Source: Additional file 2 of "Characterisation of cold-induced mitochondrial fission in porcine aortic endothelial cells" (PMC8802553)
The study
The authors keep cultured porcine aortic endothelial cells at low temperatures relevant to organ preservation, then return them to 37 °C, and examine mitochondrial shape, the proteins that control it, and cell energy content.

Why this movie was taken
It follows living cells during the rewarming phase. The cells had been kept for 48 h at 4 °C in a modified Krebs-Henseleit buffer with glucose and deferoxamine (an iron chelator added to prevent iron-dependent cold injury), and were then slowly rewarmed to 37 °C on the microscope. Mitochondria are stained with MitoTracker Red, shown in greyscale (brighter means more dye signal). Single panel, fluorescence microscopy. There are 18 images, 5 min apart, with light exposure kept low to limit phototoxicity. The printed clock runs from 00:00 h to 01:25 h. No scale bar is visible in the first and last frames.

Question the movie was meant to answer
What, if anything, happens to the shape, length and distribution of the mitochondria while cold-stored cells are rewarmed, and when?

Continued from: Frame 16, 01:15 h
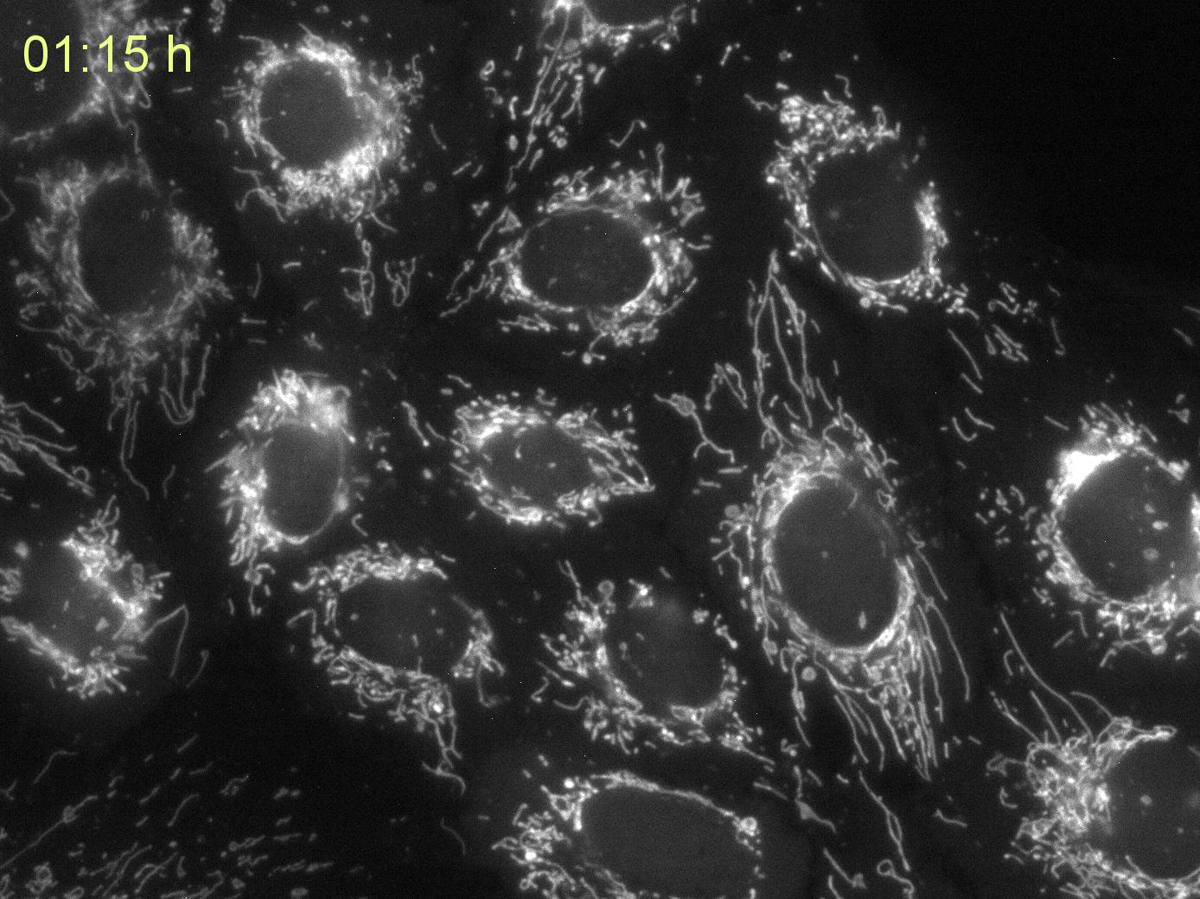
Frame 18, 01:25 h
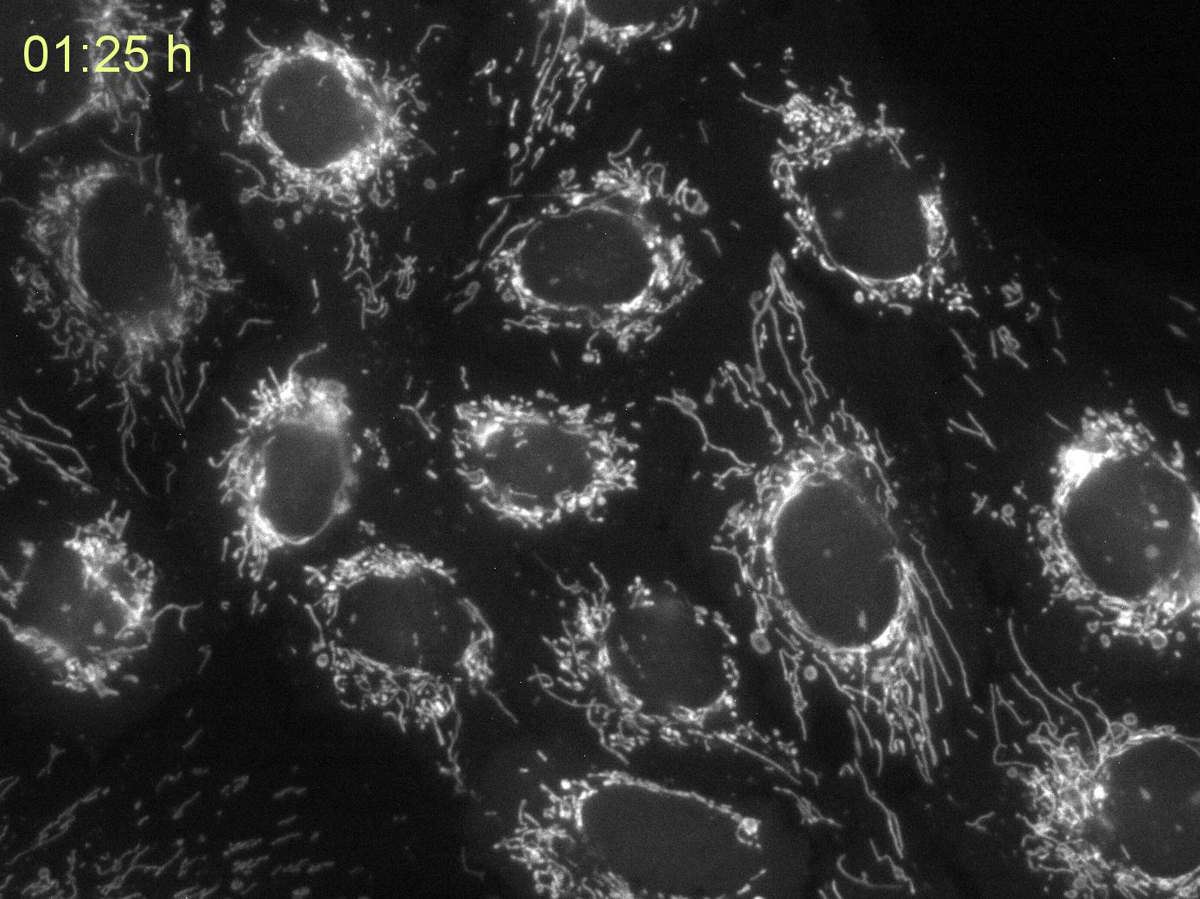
The endothelial cells end the movie still remodelling, with no settled network. The spindle cell shows how reversible this is: the threads converging in its tip shrink to a small hooked loop at 80 min, and by 85 min short, curled pieces ring the nucleus. Dynein-driven return, retraction of the tip and some fission could all contribute. The compact cell that began with two processes keeps the thin, branched-looking thread it has held out since 60 min; the thread only folds and swings outward again, so it is being repositioned rather than newly extended. The round compact cell sends a curved thread away from its body. The hairpins below the pale-ringed cell give way to straighter strands, while its neighbour's loops keep rearranging.

Small ring-shaped mitochondria are visible in several cells. They could be self-fused or curled tubules; in other cells, mitochondria that lose potential shorten within minutes into indented spheroids that look like rings, without fission (PMC5762872).

The large oval-nucleus cell keeps its long threads. Overall, rewarming reoriented mitochondria cell by cell, then lengthened them in many cells from about 45 min to a plateau, without general fragmentation but with more diffuse dye. The round compact cell's bright corner remains unexplained.

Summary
Endothelial mitochondrial shape reflects the balance between fusion (mitofusins, OPA1) and Drp1-driven fission, while motors position mitochondria along microtubules. Cold slows these processes; rewarming restores enzyme speed and probably tracks and ATP supply. At 00:00 h, mitochondria crowded around the nuclei, as short rods and beads in some cells and fine threads in others. By 00:15 h one cell had straightened its curled threads into an outward fringe, and by 00:20 h the spindle cell had aligned rods at one end, although sharper focus exaggerates this. By 00:40 h, perinuclear rings had loosened and separate rods reached into the periphery, with no net lengthening yet. From about 00:45–00:50 h, long threads appeared, clearest in the large oval-nucleus cell; by 00:55–01:05 h the mean traced length outside the dense perinuclear mass was about a third greater than at 00:40 h. It then levelled off while the network kept remodelling: the large cell kept its threads, the spindle cell withdrew its own. Between 00:40 and 01:00 h, diffuse dye rose over the nuclei and cytoplasm of most cells, then stayed raised. Recovering transport followed by net fusion is the likely explanation for the shape change, but neither was measured directly. I saw no general fragmentation, and mitochondria stayed well stained, but some dye may have leaked.

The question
The movie answers this partly. Mitochondria first reoriented and spread outward, cell by cell (00:15–00:40 h), then lengthened in many cells from about 00:45 h, as comparison of 00:40 h with 00:50 and 01:00 h shows. The change was uneven and partly reversible, as 01:25 h shows, and most mitochondria stayed perinuclear. Exact timing is weakened by drift and by soft focus at the start and at 30 min, and touching mitochondria can pass for one long one. This movie has no pre-storage image, but the study's companion movie of cells at 8 °C shows long threads giving way to shorter and rounder mitochondria over 5:40 h, so cold is a plausible cause of the initial short forms; its focus also softens, and it shows other cells for a shorter time. In human HEK293 kidney cells, cooling also disperses a tubular network (PMC5686174). Without a temperature trace, lengthening cannot be tied to a particular temperature. Images 5 min apart cannot separate fusion from stretching or alignment.

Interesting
1. Small ring-shaped mitochondria are easy to find by 01:25 h. They could be self-fused or curled tubules, or mitochondria that lost potential and collapsed into indented spheroids, which look like rings (PMC5762872). I am confident they are present, but not that they increased. Z-stacks, fast imaging, unilluminated controls and antioxidants would help.

2. Diffuse dye rises while mitochondria lengthen: over the large nucleus it goes from about 17% to 26% of mitochondrial brightness between 00:40 and 01:00 h, with no matching rise over empty glass or in the median brightness of the companion cold movie. I am confident of the relative rise, not its cause. Partial depolarisation, warming-driven dye release or a change in cell thickness could produce it; light is another candidate, because strong illumination of MitoTracker Red CMXRos can itself depolarise mitochondria (PMC6009383). Contrast appears to be rescaled in each frame, so absolute brightness cannot settle it. TMRM, raw intensities and an unilluminated field would.

3. The two compact, hazy cells diverge. Both show clearer nuclei by 00:45–00:50 h, as re-spreading after cold-induced rounding would produce. The round one stays clear apart from a bright corner, but the other is hazy again from 01:00 h. Thickness alone may not explain that; dye release or focus could contribute. I am moderately confident. A membrane marker with z-stacks, plus TMRM, would separate these.

